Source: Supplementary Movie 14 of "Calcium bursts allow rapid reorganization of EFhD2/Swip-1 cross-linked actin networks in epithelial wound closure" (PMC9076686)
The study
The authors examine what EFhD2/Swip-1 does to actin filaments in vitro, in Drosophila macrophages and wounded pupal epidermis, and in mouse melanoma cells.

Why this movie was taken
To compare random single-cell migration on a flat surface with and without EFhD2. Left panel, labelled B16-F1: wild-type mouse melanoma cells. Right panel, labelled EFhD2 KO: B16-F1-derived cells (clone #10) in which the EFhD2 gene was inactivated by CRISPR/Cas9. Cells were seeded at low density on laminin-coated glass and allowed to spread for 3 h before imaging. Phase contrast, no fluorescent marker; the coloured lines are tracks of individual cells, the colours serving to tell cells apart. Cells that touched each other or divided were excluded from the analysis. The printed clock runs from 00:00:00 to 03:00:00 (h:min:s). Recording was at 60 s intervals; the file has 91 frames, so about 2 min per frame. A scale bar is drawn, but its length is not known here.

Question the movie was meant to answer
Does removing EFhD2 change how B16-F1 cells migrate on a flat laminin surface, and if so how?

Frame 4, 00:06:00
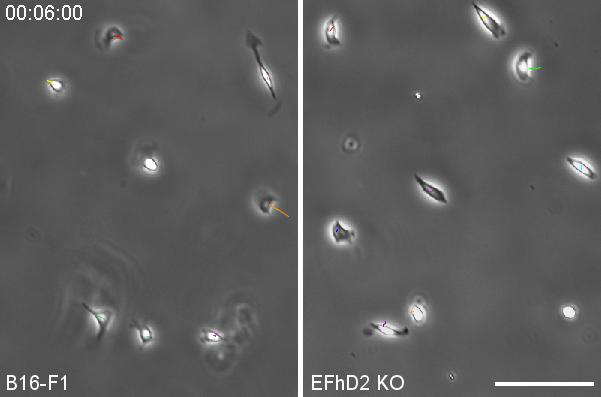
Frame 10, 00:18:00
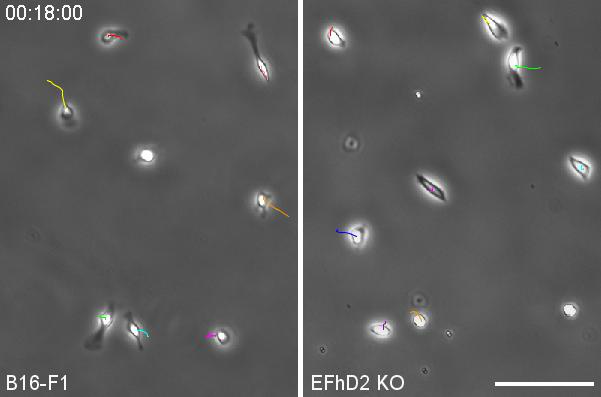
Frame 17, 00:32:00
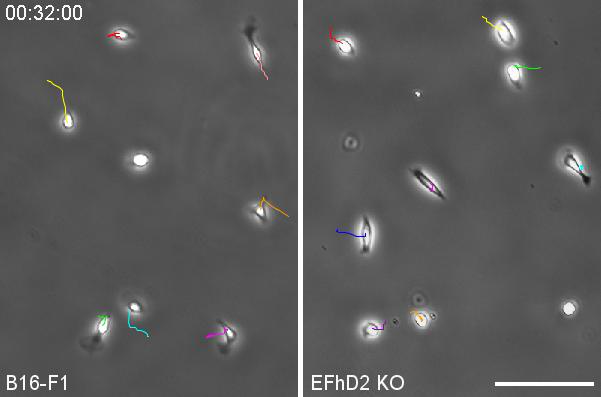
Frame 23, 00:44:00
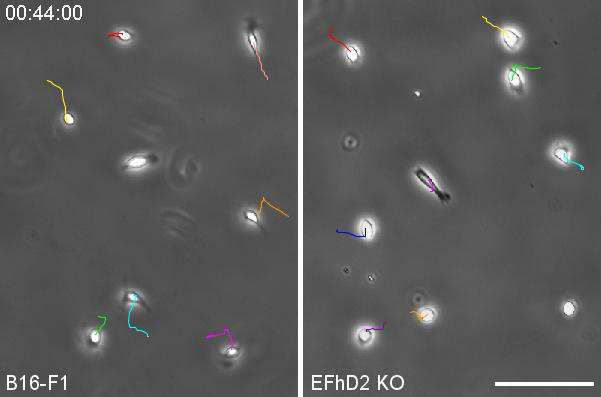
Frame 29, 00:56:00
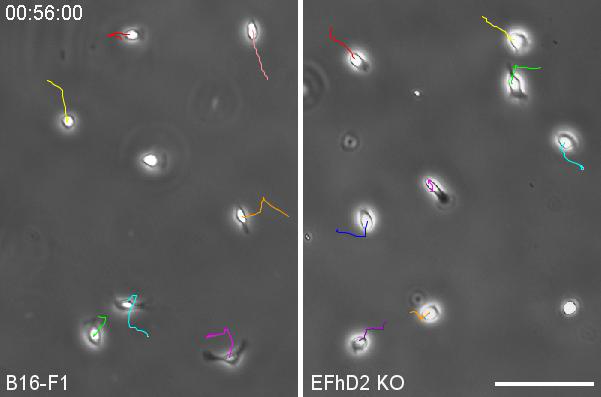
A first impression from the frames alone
A repeated knockout sequence: the crescent widens sideways, becomes two ends across the path, and stops. The frames show similar sequences in several knockout cells. A compact body forms a dark crescent, advances convex side first, then widens to both flanks and slows. Examples are 00:06–00:14, 00:18–00:30, 01:00–01:06, 01:44–01:48 and 02:04–02:12; the central cell's front fades instead between 01:06 and 01:12. The crescents last only about 4 to 12 min. One wild-type cell does the same at 00:44–01:06. My notes treated these as separate events. Inference: they may share one failure mode, a front that cannot hold its width, and this may be commoner without EFhD2. That would offer a shape-based cause of slower crawling.

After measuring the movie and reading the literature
Crescent cells stall sideways in both genotypes
In this movie 4 of 8 tracked mouse melanoma cells lacking EFhD2 form a crescent front that spreads sideways into two ends and stops, but at least 2 of 8 normal cells do it too, and eight cells each are too few to say whether losing EFhD2 makes it commoner.

Limits first. The claim that this failure is commoner without EFhD2 needs blinded counts in many cells, a second clone and rescue. None can be run on this movie. The one test of orientation came out negative: sideways stops do not exceed a random-axis expectation in either panel (5 seen against 3.5 in wild type, 5 against 4.1 in knockout; p >= 0.12 in all settings).

What is seen. A knockout cell throws out a dark crescent, moves 14-24 um in 8 min, spreads along both flanks, becomes a bar with two dark ends across its path, and halts. By eye this is clean in 4 of 8 knockout cells, 6 events; a fifth cell is weaker, and the central cell fades without splitting. Axis ratio reaches 1.6-2.2 at roughly 57-85 degrees to the path. Frames are not duplicated.

Wild type does it too. The magenta cell (twice) and the cyan cell are clean, 2 of 8 cells; orange and yellow are weaker. The first reader counted one. Lower contrast in that panel makes arms easy to miss. So the sequence does not require loss of EFhD2.

Is it commoner in the knockout? I cannot tell. By eye the knockout leads, 4 of 8 against 2 of 8 (Fisher p about 0.6, worked by hand). The automatic rule gives 5 and 5 at the main setting, but it finds sideways stops in general, and one wild-type hit is a cell rounding for division. Other settings range from 2 against 5 to 6 against 5 (wild type first), and several stricter ones favour the knockout.

How it ends. Across-path shapes last 4-14 min in 7 knockout events and 2-72 min in 5 wild-type events. The difference is not significant (p 0.086-0.19; 0.15 by cell), and three knockout cells stay elongated for over an hour.

Source paper. Fig. 6, text, Methods, review file and movie descriptions give lower speed and displacement, shallower lamellipodia and slower protrusion; I found no stop sequence. Supplementary figure pages were not viewed. A special stopping mode is not needed to account for slower crawling (inference).

Literature. Two competing lamellipodia in melanoma cells are known, and lamellipodium persistence has been measured in B16 cells on laminin after loss of another protein. What remains is the shape sequence in a few cells on flat laminin. Its mechanism, and any role of EFhD2, are untested.

Verdict: a real behaviour of these cells, present in both panels, and no evidence yet that it explains the knockout.

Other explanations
1. Commoner without EFhD2 (the reader's inference). For: 4 of 8 against 2 of 8 clean cells; KO/WT counts 5/3, 7/4, 4/2 in stricter settings and 5/2 and 3/2 at two other thresholds. Against: 5/5 at the main setting, 4/4 in two others, 5/6 in one; Fisher p about 0.6; one field, one clone. About 0.2. Even if true, a causal link to slower crawling is untested.
2. Same frequency, different ending: flanks collapse sooner in KO. For: median across-path duration 10 min (7 KO events) against 20 min (5 WT events) at AR>1.4. Against: p 0.19, 0.10 and 0.086 at three cut-offs, 0.15 per cell; one WT hit is a pre-mitotic cell and one lasts only 2 min; KO green, magenta and purple have elongated runs of 120, 66 and 68 min; fraction of frames elongated is similar (WT 0.25, KO 0.22). About 0.12; may coexist with 1 or the main explanation.
3. Contrast bias: KO arms are easier to see and WT arms easier to miss. For: checks. It can have lowered the WT count by eye; about 0.6 as a contributor, size unknown.
4. Chance: an elongating cell that stops often lies across its path. For: random-axis null expects 3.5 (WT) and 4.1 (KO) against 5 and 5 seen. Not excluded; about 0.3 for the orientation part only.
5. Image artefact. Against: raw shapes over successive frames, no duplicates. Under 0.02.

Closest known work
Nearest: PMC5436877 (opened in passages). Melanoma lines on post arrays are persistent, random or oscillatory, modelled as two competing lamellipodia. Same: two opposed fronts in melanoma cells. Left as new: the crescent-to-sideways stop on flat laminin and its occurrence with and without EFhD2, in a few cells.
PMC5364437 (opened in passages): B16 on laminin; lamellipodium persistence unchanged after FMNL2/3 knockdown despite slower protrusion and migration. Same cells, substrate and needed measure; different gene.
PMC7239657 (opened in passages): B16-F1 on laminin; Ena/VASP loss gives slower, more directional cells. Same assay; different gene.
PMC10203436 (opened in passages): two-arc shapes in model vesicles; theory only.
PMC4536999 and PMC3744483 (opened in passages): EFhD2 and lamellipodia, spreading, migration; no stop geometry found.
PMC3914813 (not opened; abstract opening): transient lamellipodia, including protrusions travelling along the cell edge.

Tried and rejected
All tool calls were used before this revision, so no further test could be run. Missing: blinding, clone #33, rescue, crescent-specific detection, power.
First segmentation gave no output, redone; first WT crops were misplaced, redone in a check. Automatic counts depend on threshold and rule. Elongated runs at AR>1.5 in any direction: WT median 18 min (23 runs), KO 8 min (15 runs), but KO also has 66, 68 and 120 min runs; not tested for significance. Speed in this movie: WT 0.75, KO 0.61 um/min, p 0.08 over 8 and 8 cells, direction as in the paper. A targeted search for pivoting in fibroblasts did not find the paper sought. Withdrawn from the first version: '5-6 of 8 KO cells' (the clean count is 4) and 'about as often'.

